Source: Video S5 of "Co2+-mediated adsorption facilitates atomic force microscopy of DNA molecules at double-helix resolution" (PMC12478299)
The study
The authors compare divalent metal ions (cobalt, nickel, magnesium) used to hold negatively charged DNA on negatively charged, atomically flat mica, and image single DNA molecules in solution by AFM. There are no cells; the DNA is a linear 496-base-pair fragment amplified by PCR from phage lambda DNA (presumably also used here).

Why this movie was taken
It covers DNA adsorbed with magnesium ions, for comparison with the other ions. An opening card reads "5A - DNA adsorption with 50 mM Mg2+"; further parts probably follow, and the paper also mentions 100 mM, but which part the last frame belongs to is unsure. It was filmed by high-speed AFM, without any fluorescent marker: colour shows height, dark for low and pale for high (colour bar -0.5 to 3.5, presumably nm). Images were flattened, filtered and aligned to reduce drift. The stated scan settings imply about 1.7 s per image; a clock is printed, reading 71.68 s in the last frame. Scale bar 40 nm in the last frame.

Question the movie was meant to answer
How does DNA on mica appear and behave over time under repeated scanning when magnesium is the adsorbing ion?

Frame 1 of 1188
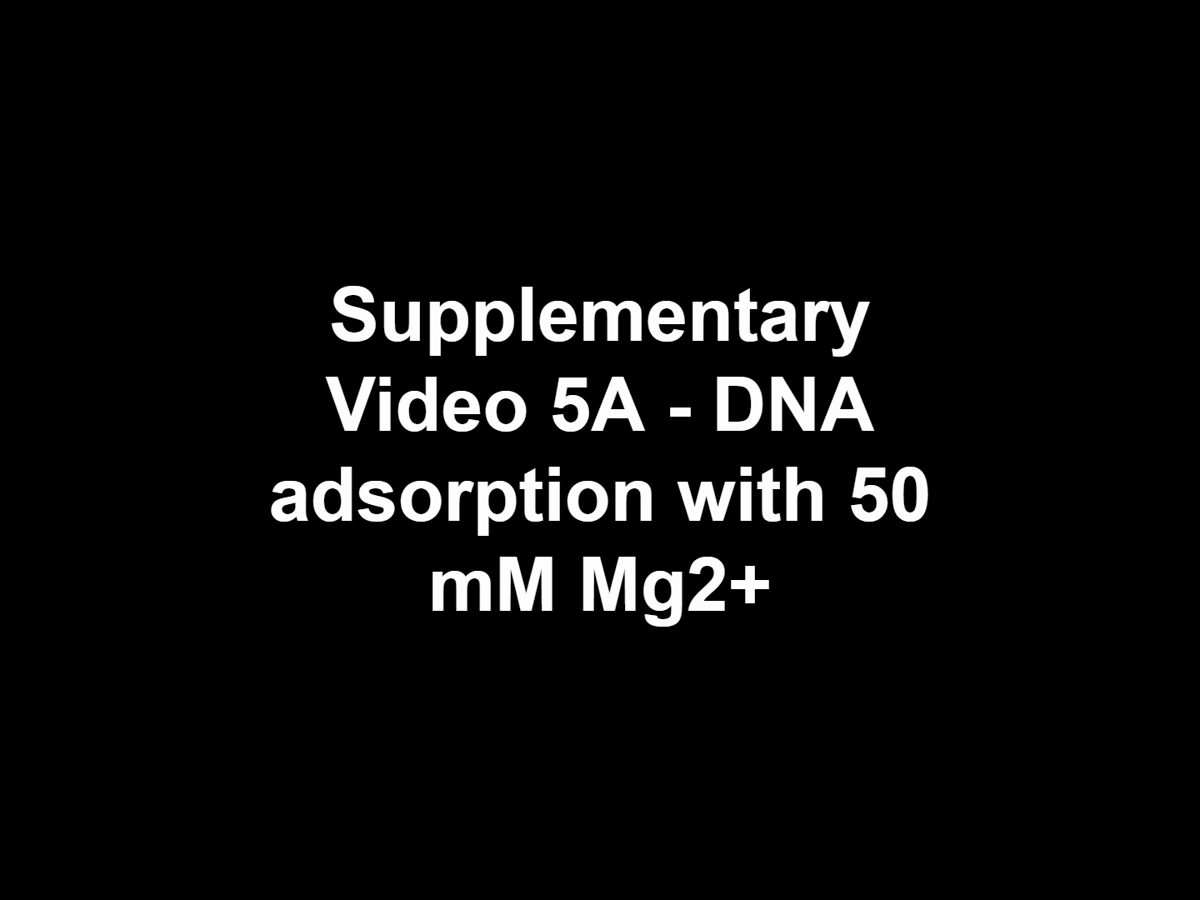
The system is bare double-stranded DNA held on mica by magnesium, with no cells or proteins to move it. Each molecule is presumably the linear 496-base-pair lambda fragment, about 170 nm long as B-form DNA and only some three persistence lengths, so it should bend gently rather than coil tightly. Its phosphate backbone and the mica are both negatively charged and would repel each other. Divalent cations gathered between them can screen that repulsion and bridge the two surfaces. In other work, Mg2+ usually holds DNA on mica more loosely than transition metals such as Ni2+ or Co2+ (PMC4326959), which would leave segments freer to slide, lift off and rebind. Its tightly held hydration shell is a likely reason.

The experiment asks whether 50 mM Mg2+ holds the duplexes firmly enough to be traced again and again under repeated scanning. Thermal motion and pushing by the scanning tip could both shift a weakly held strand, and segments moving faster than the scan would look blurred or broken.

The state of the DNA is still unknown: this frame is only the title card naming the ion and its concentration, and shows no molecule or mica. How much DNA has bound, its shape and its mobility must come from later frames.

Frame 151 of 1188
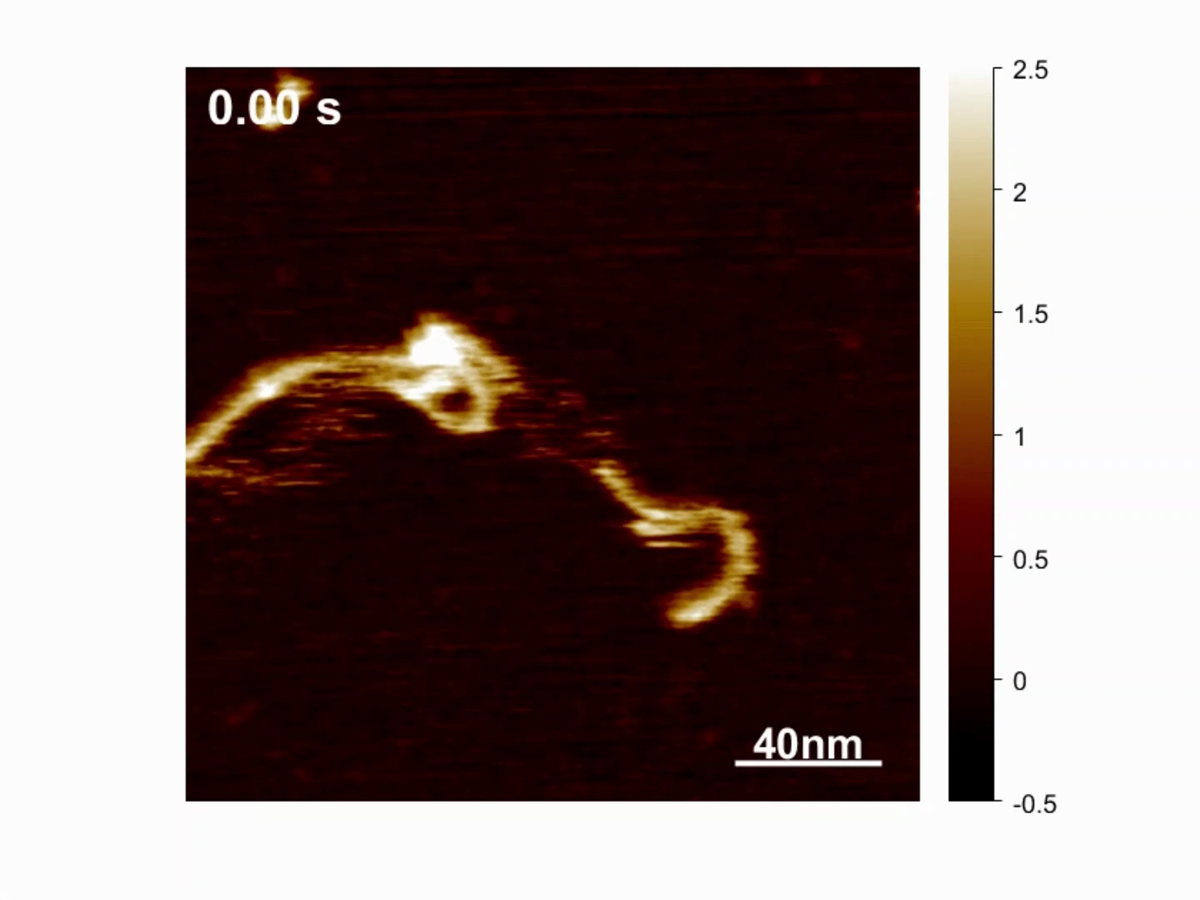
With 50 mM Mg2+, the DNA is held only in patches: some stretches lie still enough to trace, while others move faster than the tip scans them. At 0 s, the first real image, a smooth arch and a hooked segment with a free end stand about 1.5-2 nm above the mica, close to the 2 nm width of one duplex. Between them the strand breaks into short streaks over roughly 30 nm. This segment is probably not cut but weakly bridged, swinging or lifting off between scan lines, perhaps pushed by the tip. Similar streaks under the arch suggest another loose stretch.

Where the arch meets a small loop, height exceeds 2.5 nm, as expected if duplexes cross or stack. The visible path adds up to more than 170 nm and leaves the field, so two fragments may overlap here. The loop and hook bend more sharply than I predicted, so local pinning or tip force may be holding strained shapes.

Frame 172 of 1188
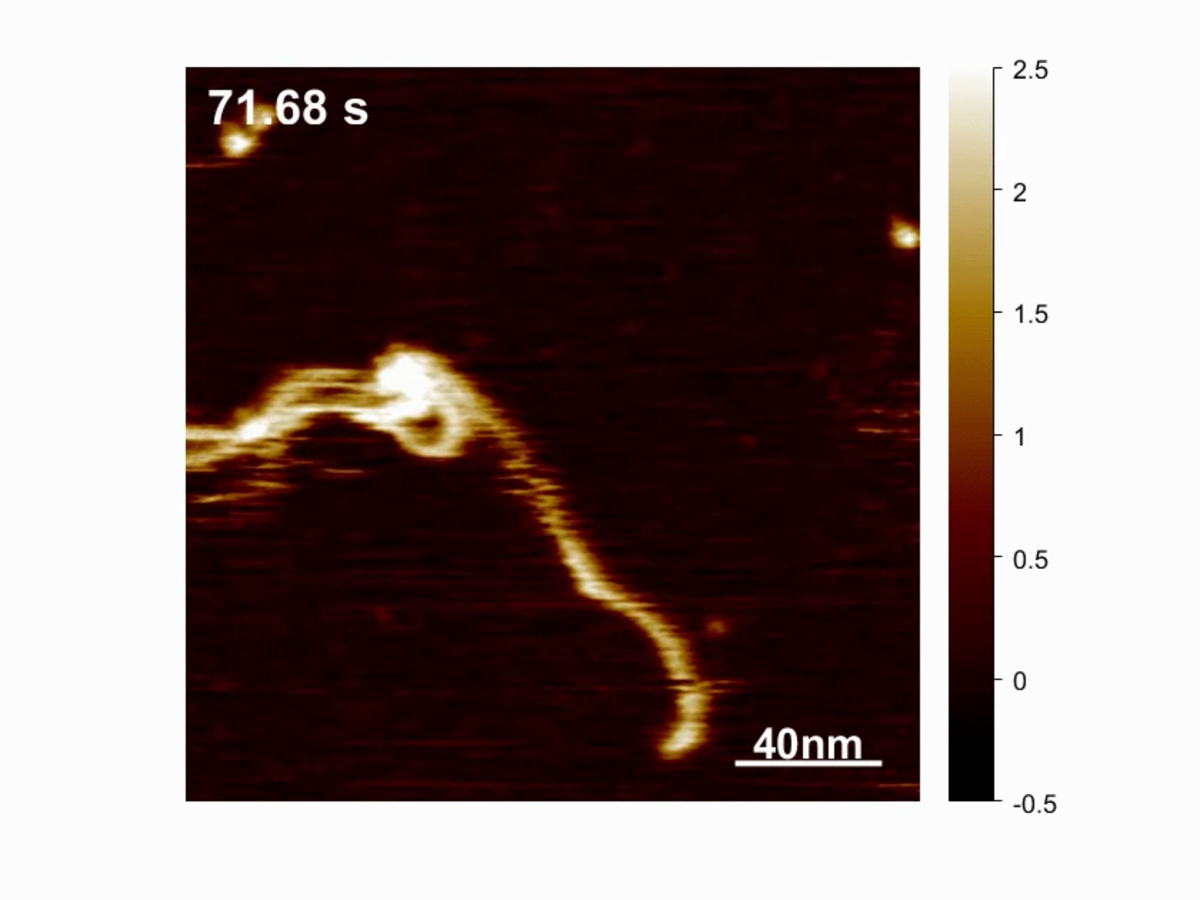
The free arm of DNA swings around the knot while staying one intact duplex: Mg2+ bridges let its segments go and rebind between images about 10 s apart, but the knot does not come apart. The streaked gap at 0 s fills with continuous strand by 10 s, supporting weak bridging rather than a cut. The arm measures roughly 115-120 nm whenever it is traced to its tip, so little DNA seems to slide through the knot. The hook has opened by 10 s. At 20 s the outer arm has turned toward a new direction and breaks into streaks, caught moving while the tip scanned it. It then lies nearly straight in the four images from about 31 to 61 s, and its end has swung into a new curve by 71.68 s. The original hook was therefore only briefly pinned, though the tip may also push the arm.

The small loop persists, probably because crossed or stacked duplexes hold each other and share more ion contacts. Beyond it, a loose stretch under the arch keeps changing shape and at times lies beside the arch as a second strand. Around 31 s a streaky, DNA-like segment touched down nearby and was largely gone 10 s later, consistent with reversible Mg2+ binding.

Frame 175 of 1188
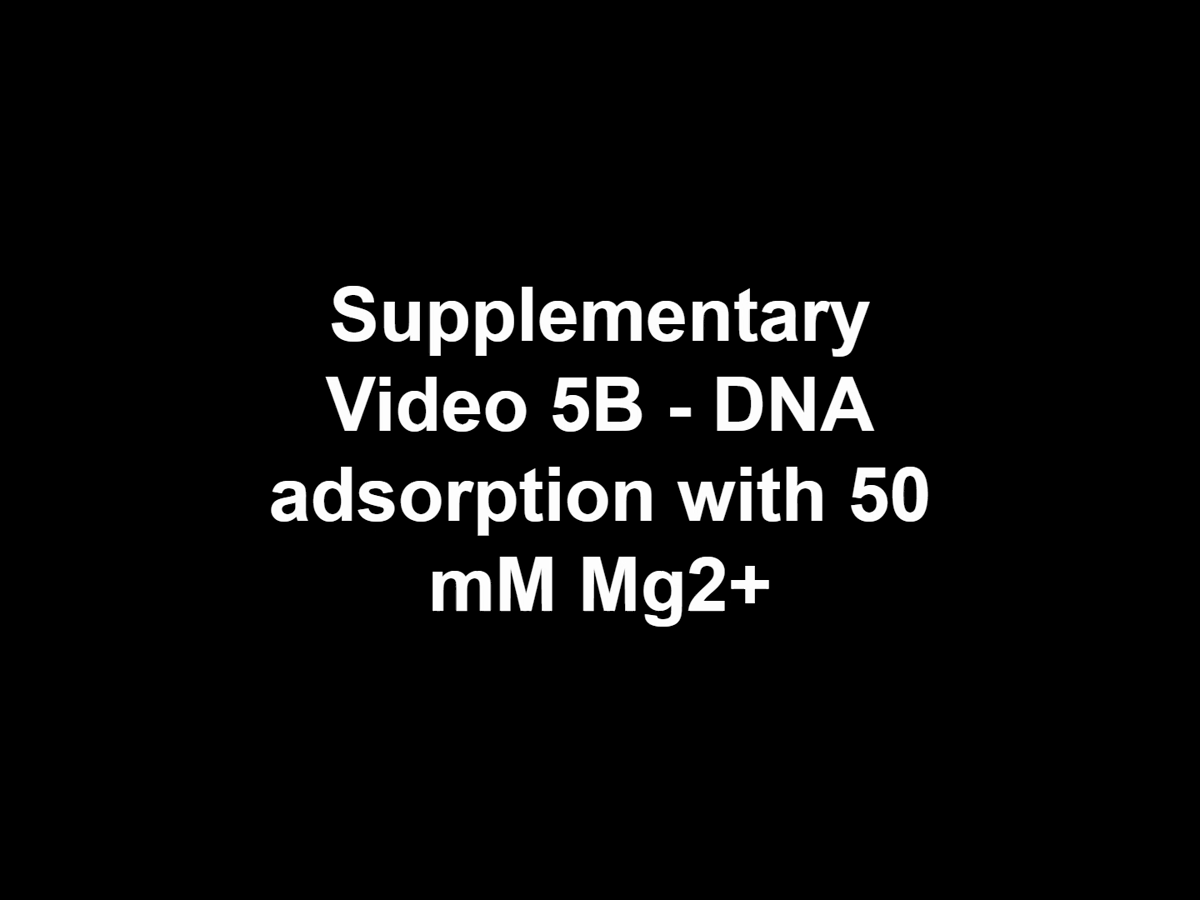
The first DNA recording has ended and the card opens part 5B, again at 50 mM Mg2+, so no molecule is visible and nothing new happens to the DNA here. The loss of the knotted duplex from view is a change of recording, not desorption. At its last view, 71.68 s, the DNA was still bound, with a jagged, mobile stretch next to the knot and a better-held outer arm.

With the ion and concentration unchanged, 5B works as a repeat. If Mg2+ bridges are generally short-lived, other duplexes should also show still stretches alternating with streaked ones, and segments that let go and rebind from one image to the next. If the bridging varies from place to place, or the knot had added extra anchoring in 5A, a simpler, uncrossed molecule would probably swing more widely or leave the mica altogether. Tip pushing remains a possible contributor in either case.

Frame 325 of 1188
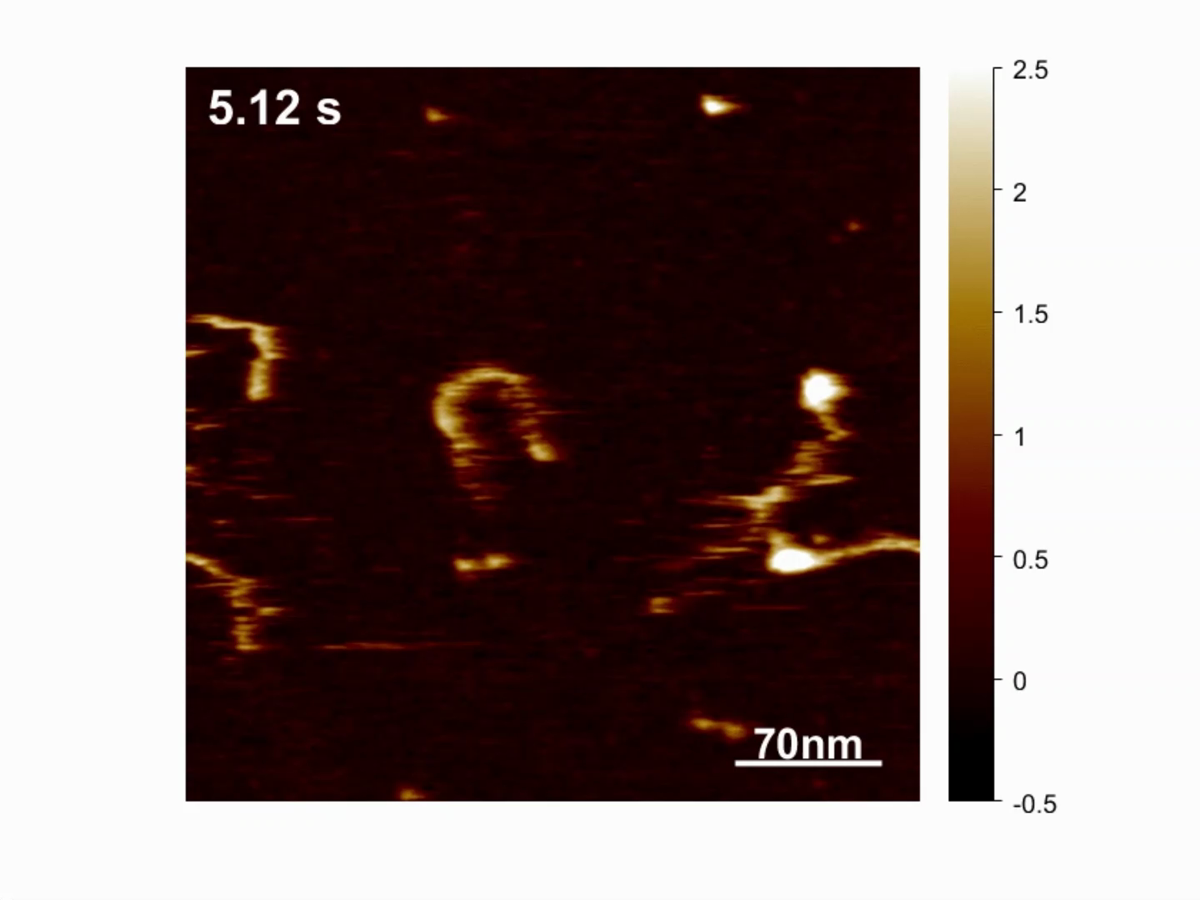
The second Mg2+ field repeats the patchy hold seen in 5A, now on several duplexes, so weak bridging is not peculiar to the knotted molecule. At 5.12 s a simple, uncrossed DNA in the middle is still bound: its curved crown is traced cleanly, while its two legs fray into scan-line streaks, one fading out altogether. About 140 nm is visible, and a short piece lies some 30 nm beyond the faded leg. It may be the far end of the same 170 nm fragment, with the stretch between lifted or swinging too fast to image, or a separate molecule.

The crown's radius, about 25 nm, is tighter than DNA's persistence length, but such a bend costs only a few kT, so thermal motion could make it and Mg2+ need only hold it.

The most jagged strand runs between two lumps taller than 2.5 nm, probably coiled DNA or debris acting as anchors. One image cannot show rebinding, or separate thermal motion from tip pushing.

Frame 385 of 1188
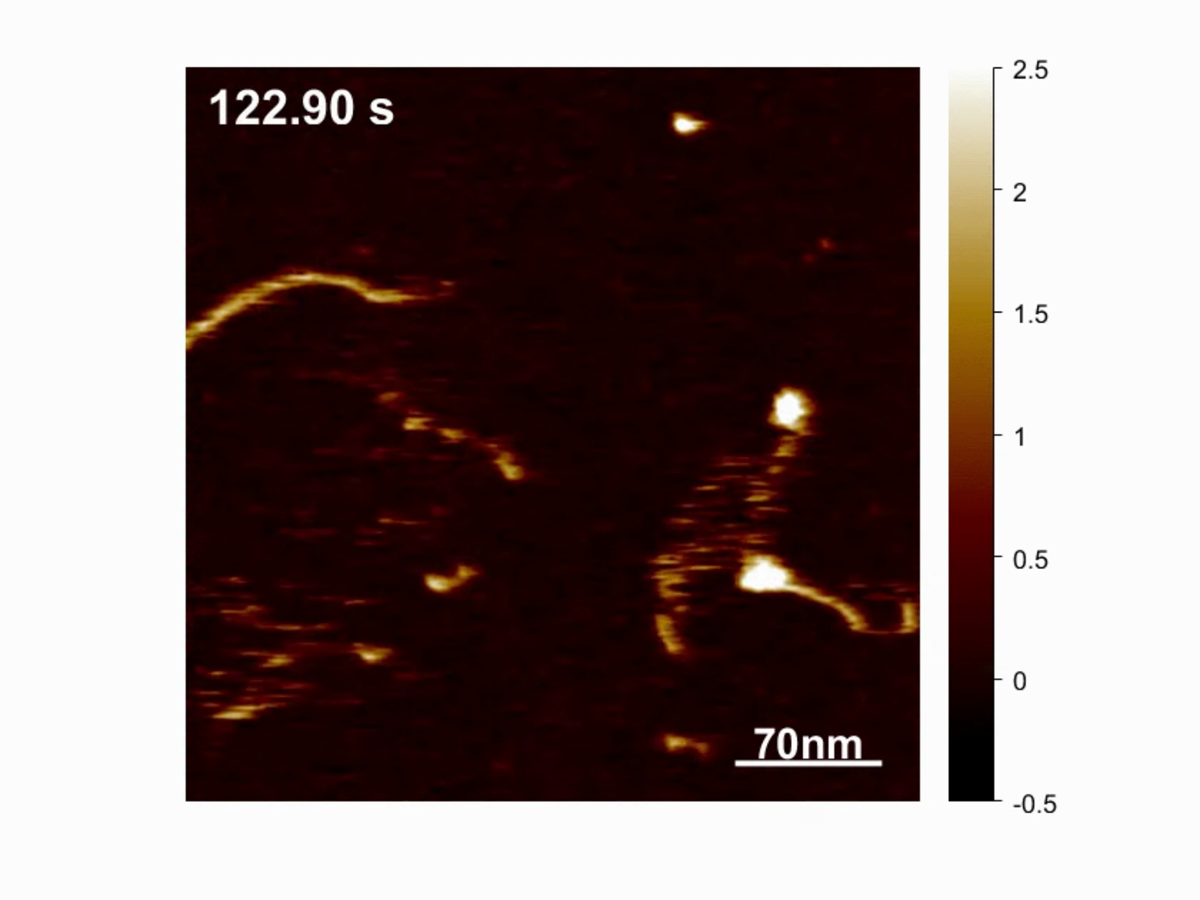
The central DNA pivots about one end that stays bound for the whole two minutes, so Mg2+ grips a few points much longer than the rest of the duplex. That end keeps within about 2-3 nm of its place relative to the upper tall lump. The curved crown is present in every image up to 61 s, although its faded leg keeps fraying, and is gone by 67 s, when the arm lies nearly straight and streaked. It then bends again: a smaller crown at 82 s, a tight loop at 97 s, a nearly straight 85 nm at 102 s, a hairpin at 113 s, and streaks at 122.90 s. The first crown was therefore a long but temporary hold, undone between two images 5 s apart, and thermal motion can easily make new bends as contacts fail and re-form. The short piece below it does not move, so I now think it is probably a separate molecule or debris.

On the left, a duplex shifts, curls and reopens as a smooth arc with about 125 nm in view. Others appear and vanish near the edge, by desorption or by sliding out of view. A strand tethered to the upper lump streaks, swings to the other side around 56-61 s, and is traced whole at 82 s for about 110 nm, passing the lower lump, before fraying again. Only the upper lump clearly anchors it. The arms swing in several directions, which favours thermal motion, though tip pushing could still contribute.

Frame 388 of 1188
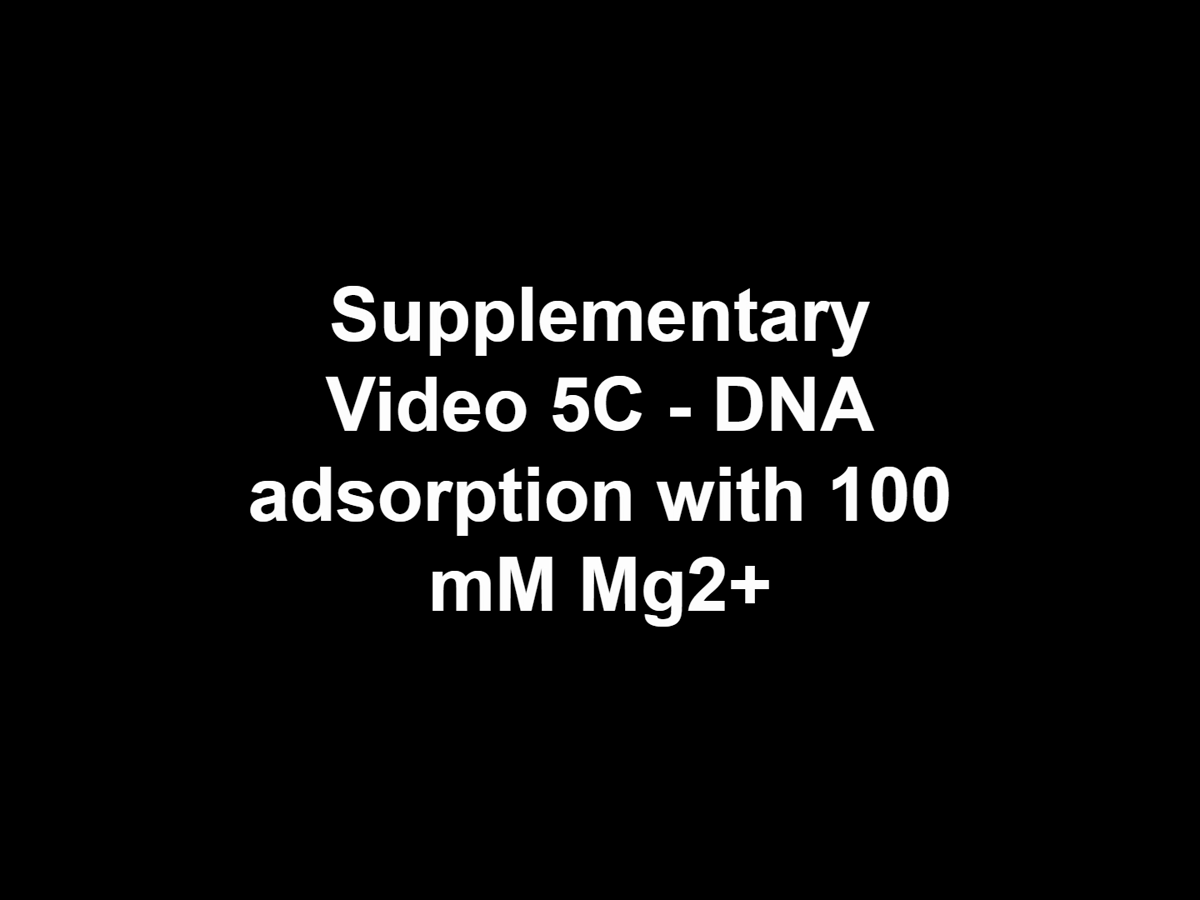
The 50 mM comparison closes with the DNA still bound in patches: at 122.90 s in 5B, one duplex lay as a smooth arc while others frayed into streaks. The card now doubles Mg2+ to 100 mM for part 5C. No molecule is visible, so the DNA's response is still unknown.

More Mg2+ should crowd more ions between backbone and mica, and shorten the range of their repulsion from roughly 0.8 to 0.6 nm (assuming a simple MgCl2 solution). If too few bridges limited the hold, more duplexes should bind, with longer still stretches and fewer streaks. If the mica sites were already nearly filled, or each hydrated Mg2+ contact is intrinsically short-lived, arms should keep swinging much as before. Stronger screening could even weaken the bridging attraction. Because 5C presumably shows other molecules, only a consistent difference across several duplexes would point to concentration.

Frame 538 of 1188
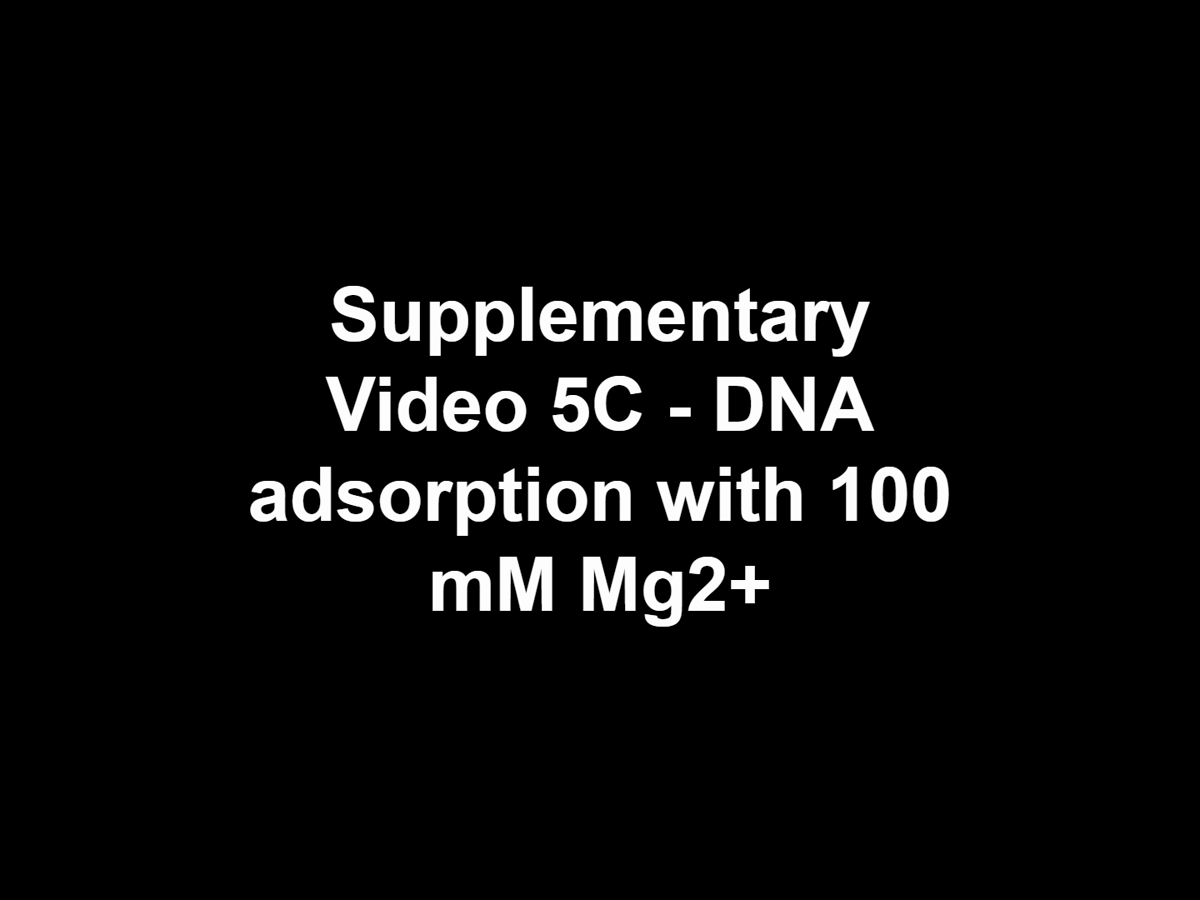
The DNA at 100 mM Mg2+ is still out of sight: the 5C title card stays up unchanged through this interval, so no binding, release or motion can be read from it. The card's duration is editing time, not time the duplexes spent with the ions, and says nothing about how fast DNA adsorbs at the higher concentration.

The predictions from the last note therefore stand untested. The most telling signs in the first 5C images will be whether free arms, which swung and frayed into streaks at 50 mM, are now traced continuously from end to end, and whether whole duplexes still come and go between scans. Longer still stretches on several molecules would suggest that too few Mg2+ bridges limited the hold; similar swinging would point instead to contacts that are short-lived however many ions are present.

